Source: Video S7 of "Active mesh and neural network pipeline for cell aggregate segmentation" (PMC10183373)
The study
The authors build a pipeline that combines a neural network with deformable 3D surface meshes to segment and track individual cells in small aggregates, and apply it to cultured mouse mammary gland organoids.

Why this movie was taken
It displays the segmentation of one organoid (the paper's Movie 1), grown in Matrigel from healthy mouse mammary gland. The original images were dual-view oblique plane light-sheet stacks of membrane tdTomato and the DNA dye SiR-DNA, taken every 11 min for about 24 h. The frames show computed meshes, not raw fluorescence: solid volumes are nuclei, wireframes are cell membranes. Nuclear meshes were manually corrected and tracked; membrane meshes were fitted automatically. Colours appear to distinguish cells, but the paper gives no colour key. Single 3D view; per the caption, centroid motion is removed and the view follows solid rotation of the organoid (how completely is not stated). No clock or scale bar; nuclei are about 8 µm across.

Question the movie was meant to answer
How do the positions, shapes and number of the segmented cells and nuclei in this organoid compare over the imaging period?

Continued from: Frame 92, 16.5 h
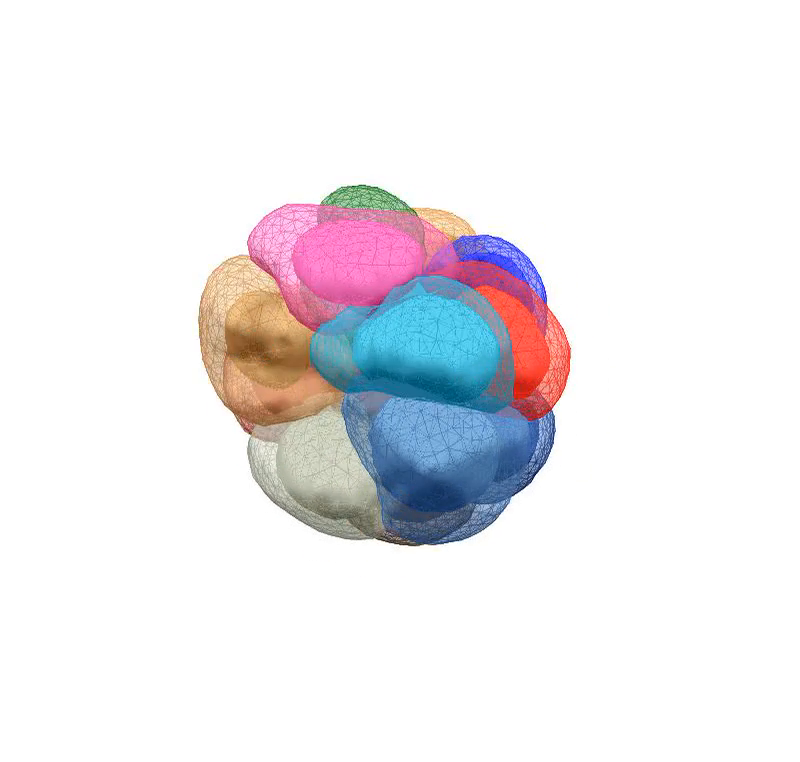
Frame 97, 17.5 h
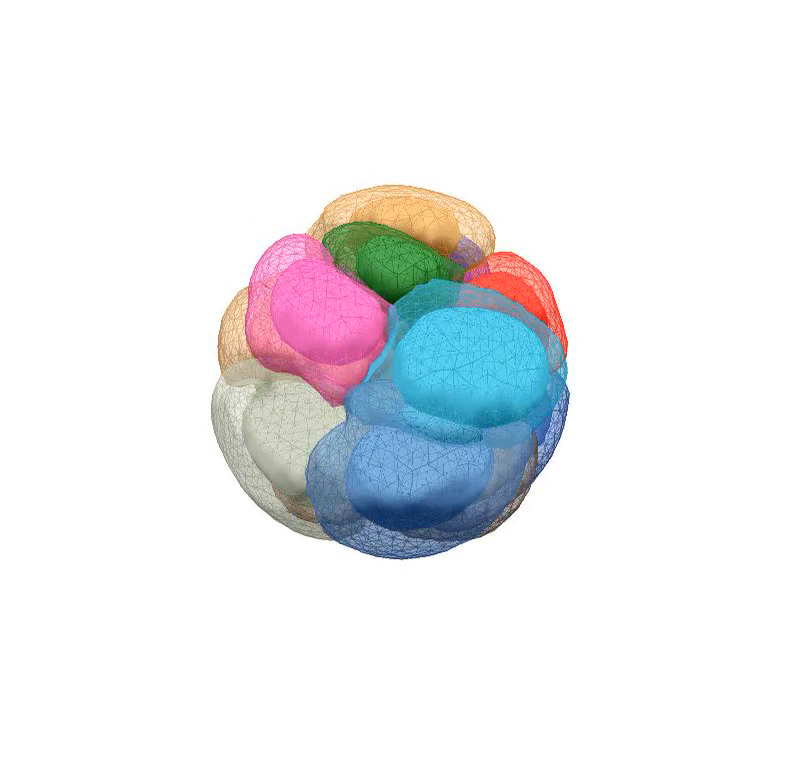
The central cell is letting go of its left-hand neighbours, and the cells above and below it close in on the vacated junction. Its leftward tail, which separated the upper cell from the lower-left one, shortens from 17.1 h and is gone by 17.5 h. As the tail retracts, the central nucleus changes from tapered to a broad, smooth oval, consistent with released tension, though approach toward the viewer may add to its size.

The upper cell withdraws its right arm by about 17.1 h and slides down and left. A cell from behind the top fills the space, gaining a broad border with the central cell, at least in projection. Between 17.3 and 17.5 h the recently surfaced lower cell spreads left and upward to meet the upper cell, another T1-like exchange, probably driven by junction contraction and new adhesion.

Forward tilting may help expose the top cells, but the lower-left cell climbs as the upper cell descends, so cells also slide. The organoid ends rounder, with no evident division.

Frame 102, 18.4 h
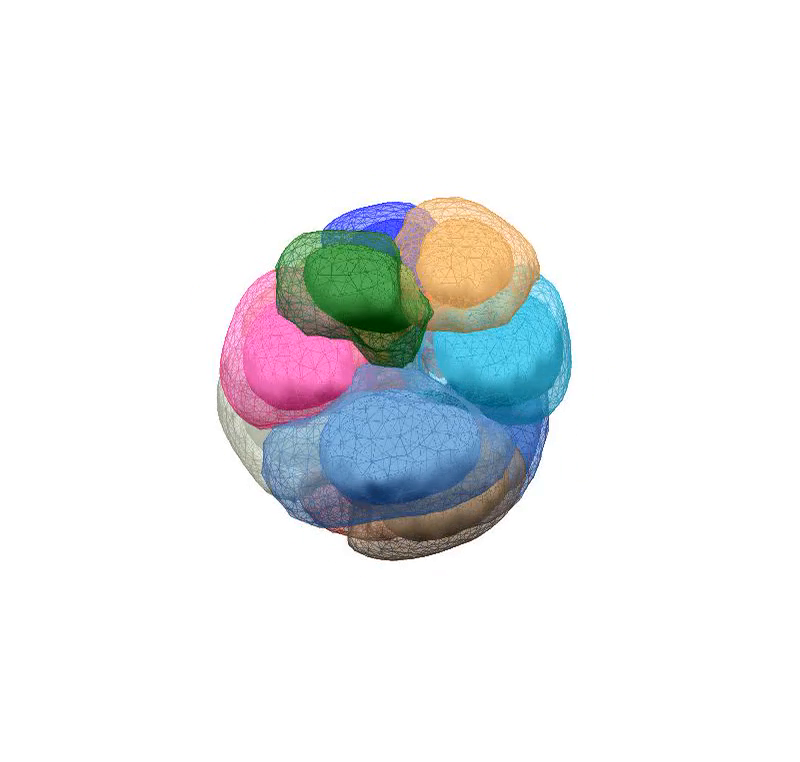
The organoid is completing another neighbour exchange: the central cell and its upper-left neighbour part, and cells from above and below converge between them. The central cell moves right from 17.8 h. Its last leftward tongue shrinks at 18.0 h and is gone by 18.2 h, while the cell behind the top drives a tapered front into the opening. By 18.4 h that front nearly meets the rising lower cell, at least in projection. Contraction of the lost junction and crawling on new adhesions probably act together.

The lower cell's nucleus lengthens sideways from 18.0 h, probably as the cell spreads or is squeezed. The topmost cell comes down over the central cell, then withdraws its left arm and rounds up, its nucleus following.

Forward tilting may bring the top cells into view, but the lower cell rises as they descend, so local convergence is real. The central nucleus looks smaller as its cell moves aside, suggesting that viewing depth contributed to its earlier breadth. A small central gap shows deeper cells, not an evident lumen; no nucleus visibly divides.

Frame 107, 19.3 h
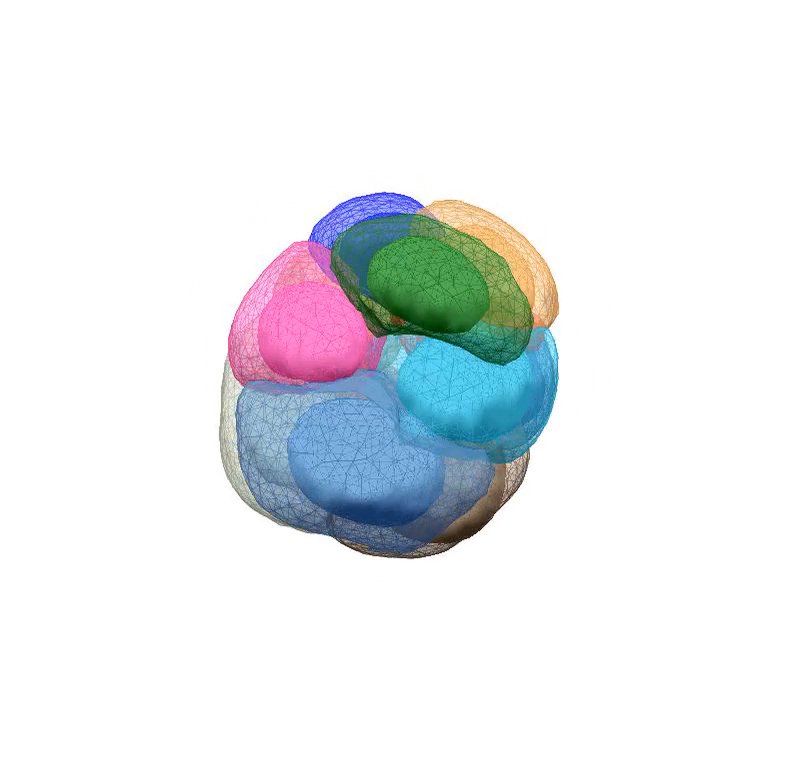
The organoid is abandoning the neighbour exchange I described as nearing completion. The upper cell's tapered front stays in the junction until about 18.7 h, then shortens and is gone by 19.1 h, so its approach to the lower cell never became a lasting contact. Meanwhile the same cell broadens to the right, over the topmost and formerly central cells, and its nucleus follows. It probably lost or released the lower adhesion and crawled on a new front, with actomyosin retracting the old one.

The formerly central cell moves back inward from 18.9 h, overlaps the lower cell and nearly rejoins its old left-hand neighbour, at least in projection. The lower cell shifts left, and its wide nucleus becomes rounder by 19.3 h, consistent with relaxed strain or a changed viewing angle.

These movements share a clockwise sense, so residual rotation may contribute, but the upper cell clearly outpaces the nearly stationary cell behind it. No nucleus visibly divides.

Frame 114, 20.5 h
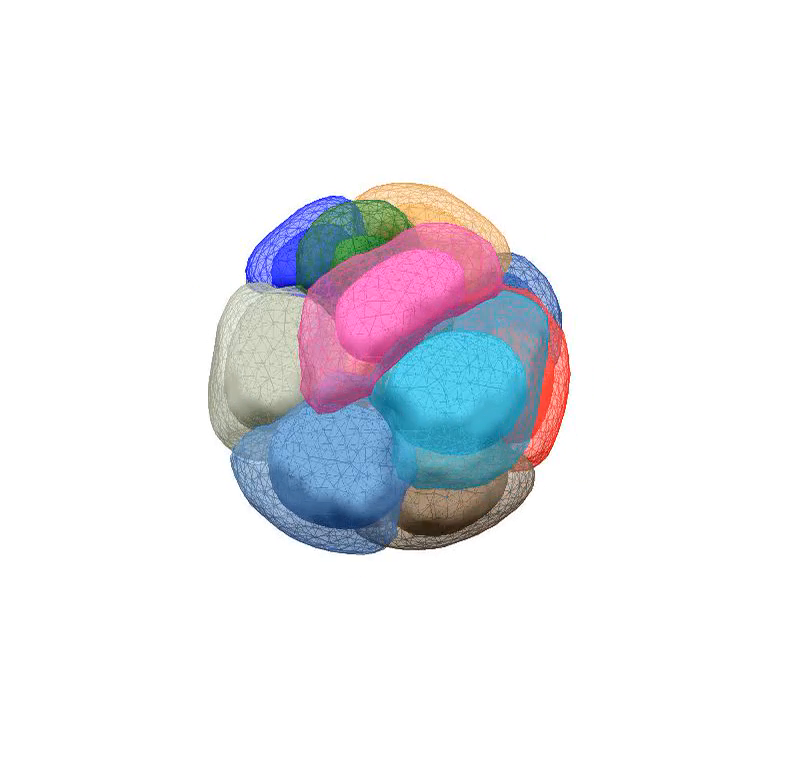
The left-hand cell is crossing over its upper neighbour, which passes beneath it the opposite way. The left-hand cell starts up and right by 19.6 h and by 20.0 h is a strap bridging the neighbour's near face, its round nucleus lengthened along the same axis. The upper cell shrinks from view on the right at 20.2 h, is almost hidden at 20.4 h and reappears on the left at 20.5 h. Crawling on new adhesions, while actomyosin pulls in the trailing side, probably drives this exchange.

The formerly central cell now lies along the strap's lower edge, so the rejoining suggested at 19.3 h has become a long border, at least in projection. The lower cell pulls in its right end by 20.4 h; its nucleus becomes compact and uncovers the bottom cell.

Residual rotation may expose cells at the left and right margins, but the opposed crossing requires local sliding. About nine nuclei are visible, with no evident division.

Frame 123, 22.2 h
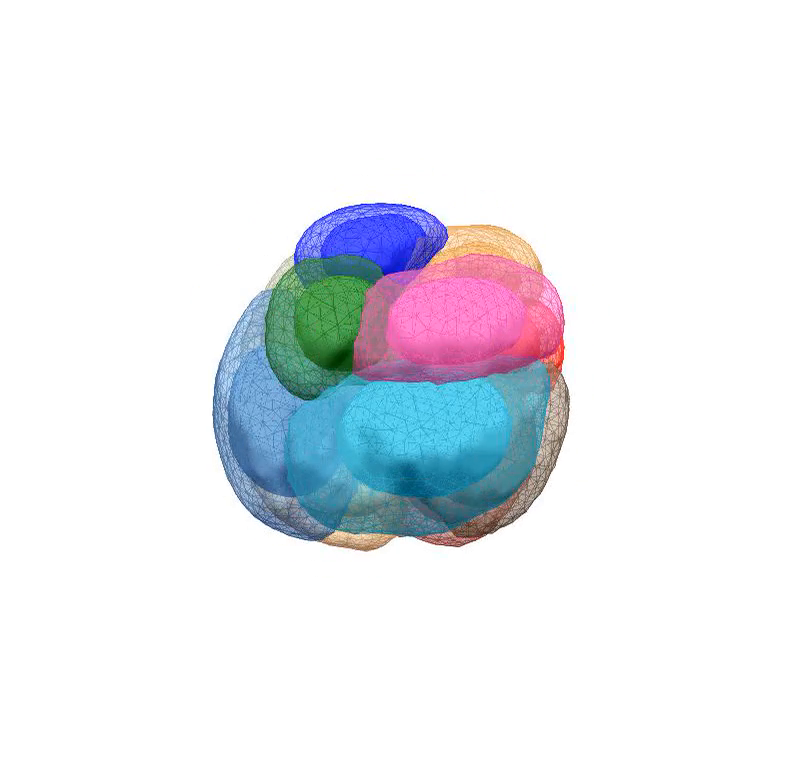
The upper cell next to the strap-like cell travels on past it, extending the crossing seen at 20.5 h. It drifts partway back above the strap by 21.5 h, without regaining the strap's right side, and shrinks behind it. It is not seen at 21.6–21.8 h, then appears at the strap's left flank by 22.2 h, bordering the lower cells. Seen from another side, its nucleus shows deep between other cells at 21.5–21.6 h, so passage beneath the strap, with new adhesions replacing old ones, is likelier than a missing mesh.

The central cell spreads left over the lower-left cell and downward from 21.1 h, its nucleus lengthening sideways, probably through crawling or compression. The strap swings toward horizontal, then shortens as it moves right.

Both flanking cells rise and bottom cells emerge, suggesting some residual tilting, yet the central cell descends slightly, so local sliding continues. The organoid stays compact, and no nucleus visibly divides.

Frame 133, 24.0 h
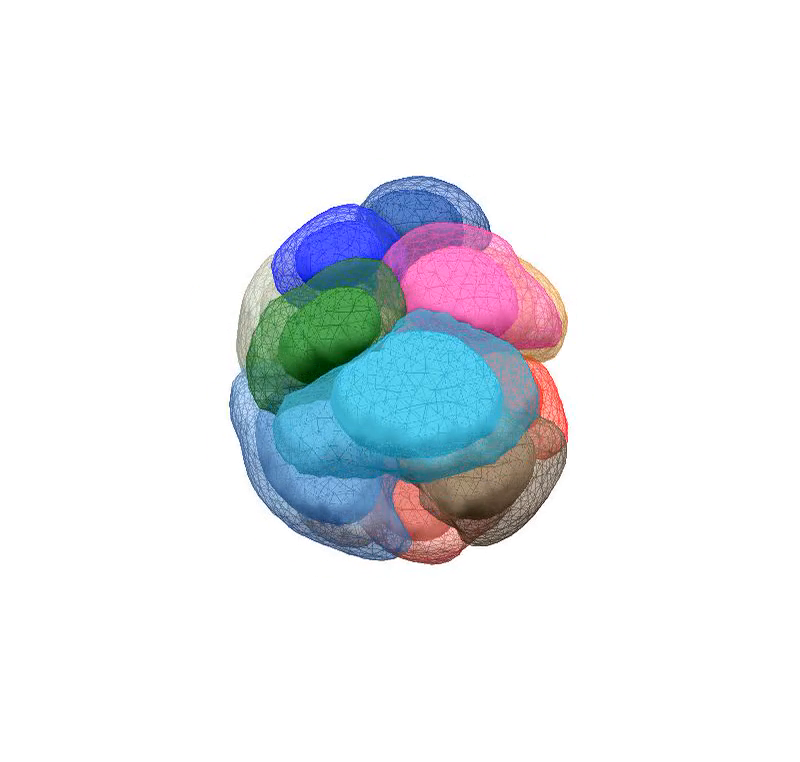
The central cell releases the lower cells and gathers itself upward, probably by contracting its rear against adhesions higher up. Its lower margin lifts by 23.1 h, leaving a foot over the right-hand cell that persists to 23.6 h and is gone by 24.0 h. This uncovers a bottom cell and its nucleus. A left lobe stays over the lower-left cell.

The strap-like cell withdraws its left end between 22.7 and 23.1 h, then shortens and rises as its nucleus becomes rounder. A narrow cleft opens beside the left-hand neighbour, exposing a deeper cell, and is largely closed by 24.0 h. That neighbour stays on the left flank, so its new position has held for nearly two hours.

Counterclockwise turning or tilting may add to this and expose another cell at the top, but the right-edge cell descends as the strap rises, so cells also slide. About nine nuclei are visible here; adding the same meshes seen from another side, the thirteen cells of the start can all be found in the last hour, with no extra one evident. The organoid's outline is nonetheless about 15–20% larger in area than in the first hours, so the cells have probably enlarged without dividing, although flattening or an unseen cavity could contribute. The day shows repeated rearrangement within a cohesive cluster, with no established division or lumen.

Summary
The organoid behaves as a cohesive but fluid cluster of about thirteen mammary epithelial cells. Cells repeatedly change neighbours while the group stays compact, probably because they remodel adhesions and use actomyosin to extend, retract and pull, though neither is labelled. Cells slide past one another from the first hours, and a T1-like exchange around 4.5 h is undone by 6.0 h. Cells also pass beneath their neighbours and come out elsewhere: at 0.4–0.7 h, 12.7–13.6 h and in steps from 20.2 to 22.2 h. Others squeeze into surface gaps at 6.5–7.1 h and 14.5–16.2 h, and their narrow nuclei then broaden; seen from another side, both had been exposed on a different flank shortly before. Protrusions can fail: one reaches the centre by 8.5 h and retracts by 9.3 h, and another approaches a new contact at 18.4 h and is gone by 19.1 h. The whole organoid also turns, and some of that rotation remains in this view, but opposed movements require local sliding. The outline alternates between round and lobed and slowly enlarges. No division is established, and gaps show other cells rather than a lumen.

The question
Largely answered. Positions change strongly: cells recognisable by mesh identity occupy different places and have different neighbours at 0.0, 4.7, 13.6, 18.4 and 24.0 h. Exposed nuclei move about 0.6 nuclear diameters per hour in projection, against about 1.1 when rotation is not followed, so much but not all of the turning is removed. Shapes also change, often reversibly, as cells become wedges or straps (1.8, 12.4 and 20.0 h) and nuclei elongate and then round up. Number shows no change: about eight or nine nuclei are exposed here at any time, but two views of the same meshes together show the same thirteen cells at the start and in the last hour. The dumbbell nucleus at 0.4–0.5 h is probably not a division, because the apparent daughter is a neighbour present from the start. Outline area rises by about 15–20% in both views, so the cells probably enlarged, but projection cannot give true volumes; the underlying 3D meshes could.

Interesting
1. Nuclei deform with their cells and recover within about an hour (7.1–7.6 h, 14.2–14.5 h). This suggests elastic squeezing through narrow gaps. I am moderately confident, since viewing angle and mesh fitting contribute. Nuclear volume and aspect ratio could be measured from the meshes, then compared with raw images and after lamin A/C depletion or myosin inhibition.

2. Many neighbour exchanges reverse (4.5–6.0 h, 18.4–19.3 h), so new contacts may stay weak while the tissue remains fluid. I am fairly confident about rearrangement, less about true contacts, which I see only in projection. Contact lifetimes could be computed in 3D, and E-cadherin and myosin imaged live.

3. Cells tunnel beneath neighbours from one face to another (6.4–7.1 h, 14.4–14.9 h, 21.5–22.2 h), so the organoid may have no fixed inner and outer cells at this stage. I am fairly confident that they cross, less that they lose all contact with the matrix on the way; why they do it is speculative. Each cell's depth and matrix contact could be tracked alongside polarity markers, with integrin blocked, to test whether crossing stops once a lumen forms.

